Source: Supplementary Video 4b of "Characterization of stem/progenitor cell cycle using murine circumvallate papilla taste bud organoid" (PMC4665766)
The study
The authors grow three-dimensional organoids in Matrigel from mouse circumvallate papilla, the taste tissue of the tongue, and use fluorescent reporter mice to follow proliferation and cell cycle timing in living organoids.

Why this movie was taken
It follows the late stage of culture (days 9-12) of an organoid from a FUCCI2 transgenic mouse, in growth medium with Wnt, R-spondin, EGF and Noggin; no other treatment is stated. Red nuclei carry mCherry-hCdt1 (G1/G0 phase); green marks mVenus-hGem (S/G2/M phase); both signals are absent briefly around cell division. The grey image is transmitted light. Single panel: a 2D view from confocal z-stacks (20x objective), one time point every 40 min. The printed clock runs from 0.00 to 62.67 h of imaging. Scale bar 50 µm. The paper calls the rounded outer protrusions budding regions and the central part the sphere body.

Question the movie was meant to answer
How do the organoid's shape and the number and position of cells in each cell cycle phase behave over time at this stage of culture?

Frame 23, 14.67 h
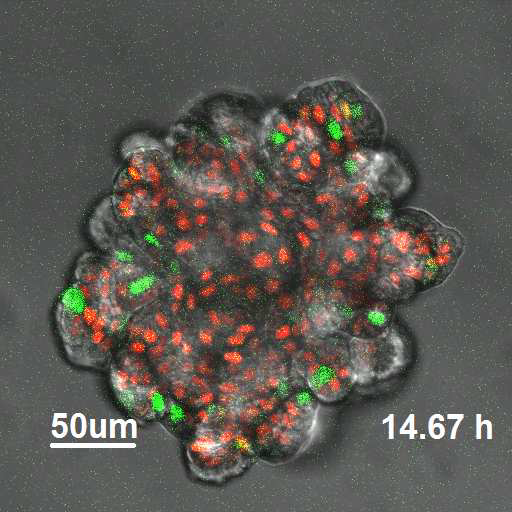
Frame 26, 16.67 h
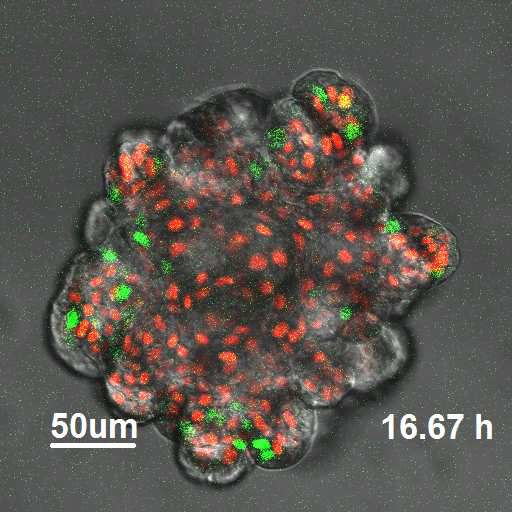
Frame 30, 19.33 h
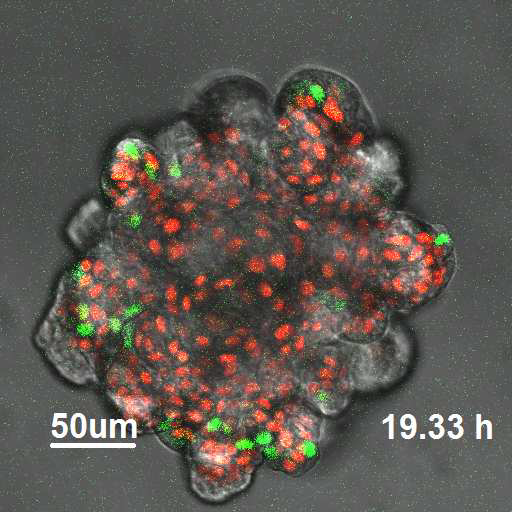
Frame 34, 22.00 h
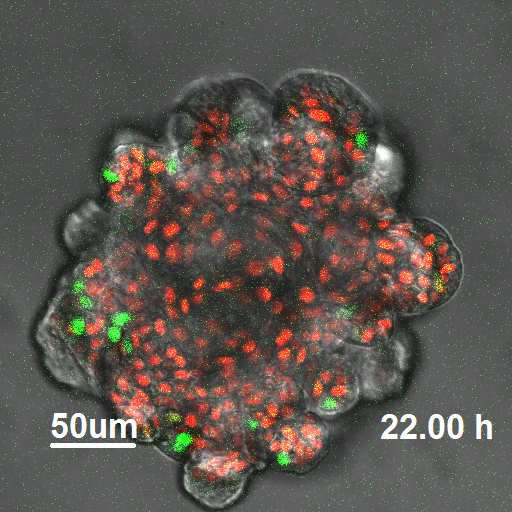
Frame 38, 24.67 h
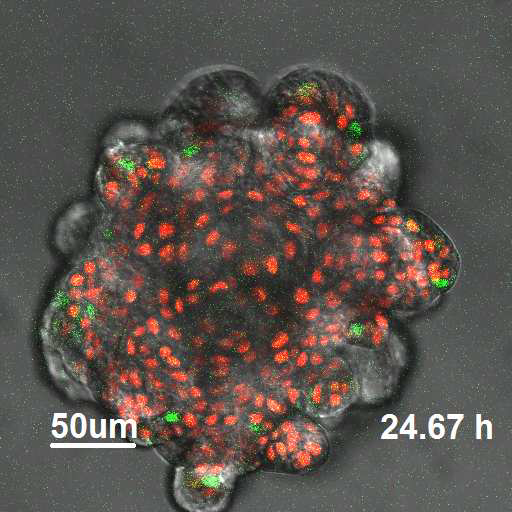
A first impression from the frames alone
Cells circle together inside one bud, then stop as body nuclei become aligned in rings. Seen in this plane: nuclei repeatedly enter and leave this bud while its outline stays put. The 3D view reported in the notes shows collective circling at about 20 degrees per hour from roughly 13 to 32 h, without rotation of the body. It ends close to when concentric alignment becomes clear at about 30-33 h. Established: persistent rotation occurs in mammary organoid alveoli. Inference: rotation may reflect a motile, low-friction state lost through crowding, stronger adhesion or matrix deposition. The coincidence with layering may be chance.

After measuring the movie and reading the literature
One taste organoid bud rotates, then slows sharply
In one bud of one mouse taste organoid the cells circled together in one direction for about a day, making roughly one and a half turns, and then slowed sharply around the time the nuclei in the organoid body lined up in rings.

The limits come first. This is 1 bud in 1 organoid; 0 of 3 other organoids circle at a comparable rate; and the cause of the slowing cannot be tested in these movies.

The first reader reported that cells in the upper left bud circle together and stop as body nuclei become aligned in rings. The circling is real. The 3D view of the same organoid shows labelled nuclei running along the bottom of the bud and back over the top. Matching a rotating patch between frames, with the fixed rendering grid removed, gives a start at about 5-8 h, a rise to 28 degrees per hour at 24-30 h, and a sharp slowing at 30-34 h. Between frames 8 and 52, 42 of 44 steps go counter-clockwise, about one and a half turns. The authors' own tracked cells agree on direction and timing. Six of six body patches stay near zero, four of them in the main movie where there is no grid, so drift or swinging cannot explain it.

Three details differ from the report. It starts earlier. It slows rather than stops: patch matching still finds 4-6 degrees per hour until about 49 h, while the tracks show about none. And the main movie alone does not show a clean circle, since its plane only clips the bud. The upper right bud also turns slowly counter-clockwise in the main plane in 50 of 53 steps, but less clearly in 3D, and the right bud reverses.

Alignment of body nuclei rises between 24 and 33 h, so the coincidence is real. But rotation was speeding up during that rise, and the neighbouring bud turned on afterwards. The bud lost most of its S/G2/M signal by about 13 h, long before it slowed, so leaving the cell cycle is a poor explanation. Crowding, adhesion and matrix build-up remain inference.

The source paper draws these loops in Fig. 7a and Video 5 and plots faster movement in buds. Its text describes movement along the outer layer; I found no mention of rotation, its timing or its end. Figs 5 and 6 and Supplementary Fig. 7 do not add it. The nearest opened outside paper reports persistent rotation of mammary organoid alveoli. This is a new case of a known kind, already drawn but unnamed in the source. Raw z-stacks through the neck would show whether a joined bud can turn against a still body.

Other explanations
Rigid swing or stage drift: rejected (about 2%); over 500 degrees net while body patches stay near zero.

Tracking or rendering artefact (about 3%): two methods and direct viewing agree, and removing the fixed grid does not change it.

Radial flow of newborn cells: not the main motion; tracks close on themselves in Video 5. Some exchange at the neck is possible.

A separate spheroid overlapping the organoid and turning on its own (about 15%): the bud becomes an almost complete ball with a dark gap to the body, but it is part of the outline at frame 1. The test, raw z-slices through the neck, cannot be run here.

Slowing caused by exit from the cell cycle: not favoured; the green share of the bud fell from 0.48 to 0.12 by about 13 h, while rotation peaked at 24-30 h.

Slowing unrelated to body alignment (about 50%): one coincidence only, and the upper right bud keeps turning slowly well after alignment in the main plane and in the authors' tracks.

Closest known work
PMC4665766 (source; read in part): same bud, loops drawn and speed plotted; rotation not named, timed or related to shape in the parts read.
PMC10903482 (opened, passages only), the nearest outside paper: human mammary organoid alveoli rotate persistently, with both hands seen; it cites jamming by density or adhesion as ending collective migration, and links of rotation to basement membrane assembly. Same: a rounded end of a larger organoid rotates. Differs: tissue, collagen gel, much faster (up to 1 um/min).
PMC7903752 (opened, passages only): whole pancreas and cholangiocarcinoma organoids rotate, and neighbours may not.
PMC6514079, PMC4686989, PMC9943890 (abstracts only): rotation of chick gut organoids, confined sheets and colonies.
Left as new: naming and timing such rotation in a bud of a taste organoid. No other taste organoid paper on it appeared in my searches, which cover titles and abstracts only.

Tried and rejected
Optical flow underestimates the rotation by more than half, so it served only for the time course; a first run returned nothing. Motion of the bud centre relative to its outline gave only weak signals and failed in the body. The worry that the fixed grid forced zeros was tested by removing it and in the grid-free main movie: body zeros stayed, but late turning in the bud became clearer. I dropped my earlier idea that direction is lost before motility, because patch matching and tracks disagree about the late phase. Cell-cycle exit as the cause did not fit the time order.

